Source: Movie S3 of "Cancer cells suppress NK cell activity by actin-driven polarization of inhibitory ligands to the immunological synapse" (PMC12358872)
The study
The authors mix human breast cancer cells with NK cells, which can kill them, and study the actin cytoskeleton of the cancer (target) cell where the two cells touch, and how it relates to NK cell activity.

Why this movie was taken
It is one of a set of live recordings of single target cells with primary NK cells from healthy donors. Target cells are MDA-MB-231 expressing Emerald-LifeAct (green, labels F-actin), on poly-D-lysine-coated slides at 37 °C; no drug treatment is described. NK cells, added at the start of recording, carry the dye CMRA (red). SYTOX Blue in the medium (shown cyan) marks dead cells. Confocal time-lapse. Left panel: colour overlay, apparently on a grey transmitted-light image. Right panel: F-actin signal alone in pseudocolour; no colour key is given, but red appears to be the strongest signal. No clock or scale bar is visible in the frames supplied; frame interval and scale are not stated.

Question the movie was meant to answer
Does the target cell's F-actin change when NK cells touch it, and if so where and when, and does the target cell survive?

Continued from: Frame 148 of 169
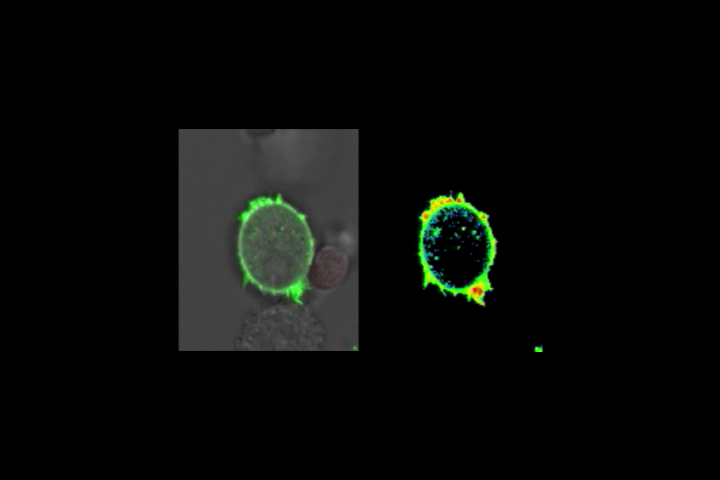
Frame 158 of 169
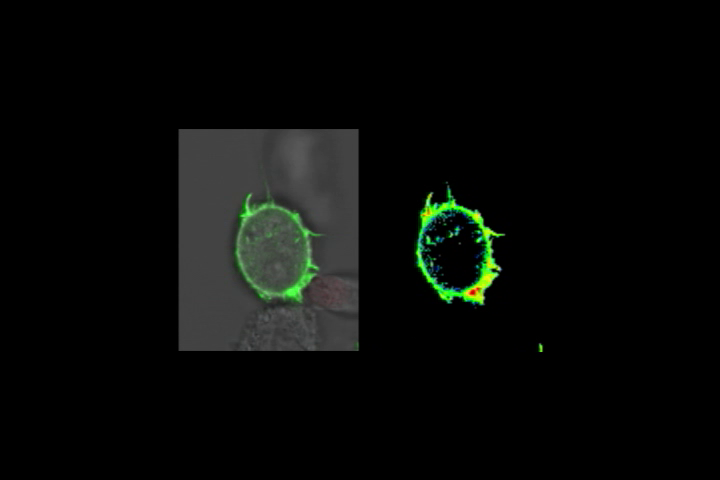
The target now concentrates its strongest F-actin directly against the lower NK cell, the closest spatial match in this second encounter. The NK cell stretched outward, then brought its blunt end down onto the corner where the dense actin mass already stood, so it partly came to existing actin. The mass has since kept its intense core and broadened up the NK-facing cortex as a thick band ending in short projections. That extension suggests contact-driven assembly, though pulling or folding of adherent membrane could contribute. The granular cell still lies close to the core, so its influence is not excluded.

At the upper pole, the cap has lost most of its foci and its crown has thinned to ordinary cortex, but its shoulder end is still enriched around the base of a curved spike, so the accumulation is fading unevenly after release. A long, faint strand also remains there; it points the way the upper NK cell left and runs beside a blurred, out-of-plane body, perhaps as a tether. A spike lengthening on the opposite shoulder, with no NK body evident, shows that protrusive activity is still not confined to contacts.

SYTOX Blue remains excluded.

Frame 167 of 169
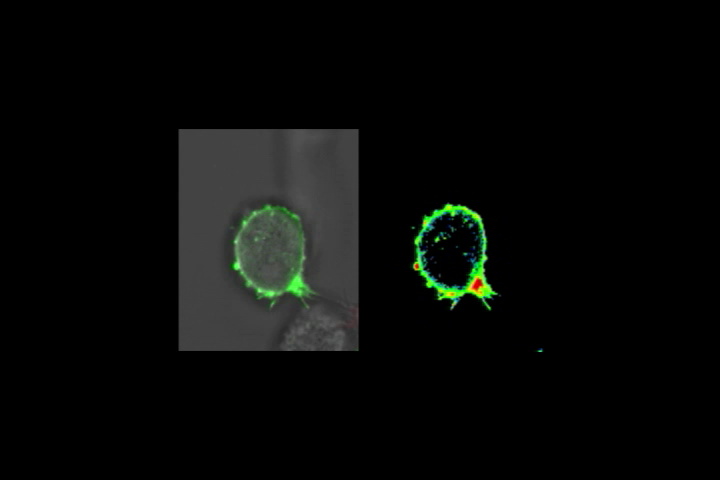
The lower NK cell is pulling off the target, and the target's densest F-actin remains where it was held. While the NK cell's blunt end was still close, the band there split into two intense foci with short spikes. The NK body then withdrew to the edge of the field, and the foci gave way to one large core in a cone drawn out toward it. A thin, unlabelled strand links the cone's tip to the NK cell, so a last adhesion is probably pulling on the cortex. Tension could shape the cone and bundle its filaments, but actin was concentrated before withdrawal, so pulling alone does not explain it. The granular cell shifted by about a third of its own width in the same direction as the NK cell, to just off this corner, and one spike points at it; the two may be stuck together, and its role remains open.

At the upper pole, a spike briefly thickened at its base, then the spikes vanished, leaving low knobs. A small intense knob, perhaps a bleb or folded protrusion, has appeared on the far flank with no NK cell evident. The target's optical section is now only about three-quarters of its size at the start, through contraction or a changed level of focus, but SYTOX Blue remains excluded: the target has so far survived this engagement.

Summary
The target's F-actin forms a cortical shell that constantly makes and resorbs spikes, knobs and probable blebs, and NK cells met this already active cortex. Before contact (frame 1) the shell was nearly even. The first NK cell spread along one flank by frame 19, but only near frame 38 did that lower flank become F-actin-rich, most strongly beside the NK cell's uropod-like knob. The NK cell narrowed its hold by frame 52, was separated by frame 57 and had left the field by frame 67. F-actin in the middle of that flank peaked after release (frames 67–76) and faded by frame 86; the lower corner stayed above its starting share until about frame 119. At frame 95 a new actin-rich shoulder arose with no contact visible in this plane.

From about frame 114 NK cells returned, and two flanked the target by frames 124–138. Their advancing edges bordered strong F-actin patches (frames 124–129). The upper contact gained a spiky cap by frame 143, which had largely thinned by frame 158 after that NK cell left. The lower contact gained the densest mass (frames 148–162), drawn into a cone as the NK cell withdrew (frame 167). These later patches were far more intense than the first. SYTOX Blue stayed excluded throughout.

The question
The movie answers this partly. The target's F-actin does change around NK contacts: it accumulates at or beside them, with a clear delay at the first, most clearly at frames 38, 129, 143 and 158–167. The film holds only 36 recorded time points, each repeated for several frames, so faster steps are unseen. Causation is less clear. Patches also formed without visible contact (frame 95), some NK cells moved onto existing actin (frames 138, 158), and some contacted cortex stayed thin (frames 134, 148). Pulling or folded membrane could add signal.

Survival is clear within the recording: the target kept a continuous cortex and excluded SYTOX Blue through frame 167, whereas targets in sister movies S4 and S5 broke down or lost their actin rim after NK contact, with SYTOX Blue signal rising in those recordings. Its optical section did shrink by about a quarter, through contraction or changed focus. Later death remains possible, and one cell cannot show that F-actin protected it. In earlier work, synaptic F-actin in breast cancer cells went with resistance to NK killing, and silencing CDC42 or N-WASP reversed it [PMC10585106].

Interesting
First, the F-actin cone points along a thin strand to the departing NK cell (frame 167), suggesting that NK pulling bundles or recruits target actin. I am moderately confident of tension, less of recruitment. Pulling with an NK-ligand-coated bead, with and without Arp2/3 or formin inhibition in the target, would test it.

Second, the first flank bias strengthened after the NK cell let go and outlasted it, so the cortex may briefly remember an NK cell. Confidence is low to moderate, because spontaneous patches also occur. Rho-family biosensors, with many contacts compared against untouched cortex, would test it.

Third, a granular cell without CMRA, LifeAct or SYTOX Blue signal lay near or beside the target from about frame 114, close to the corner where the densest actin formed, and a target spike points at it (frame 167). It is about twice as wide as the compact lower NK cell and close to the target's size, so a cancer cell with little or no LifeAct is likelier than a dye-poor NK cell. It may share in the response. Confidence is low; CD56 and lineage staining with three-dimensional imaging would identify it and reveal hidden contacts.

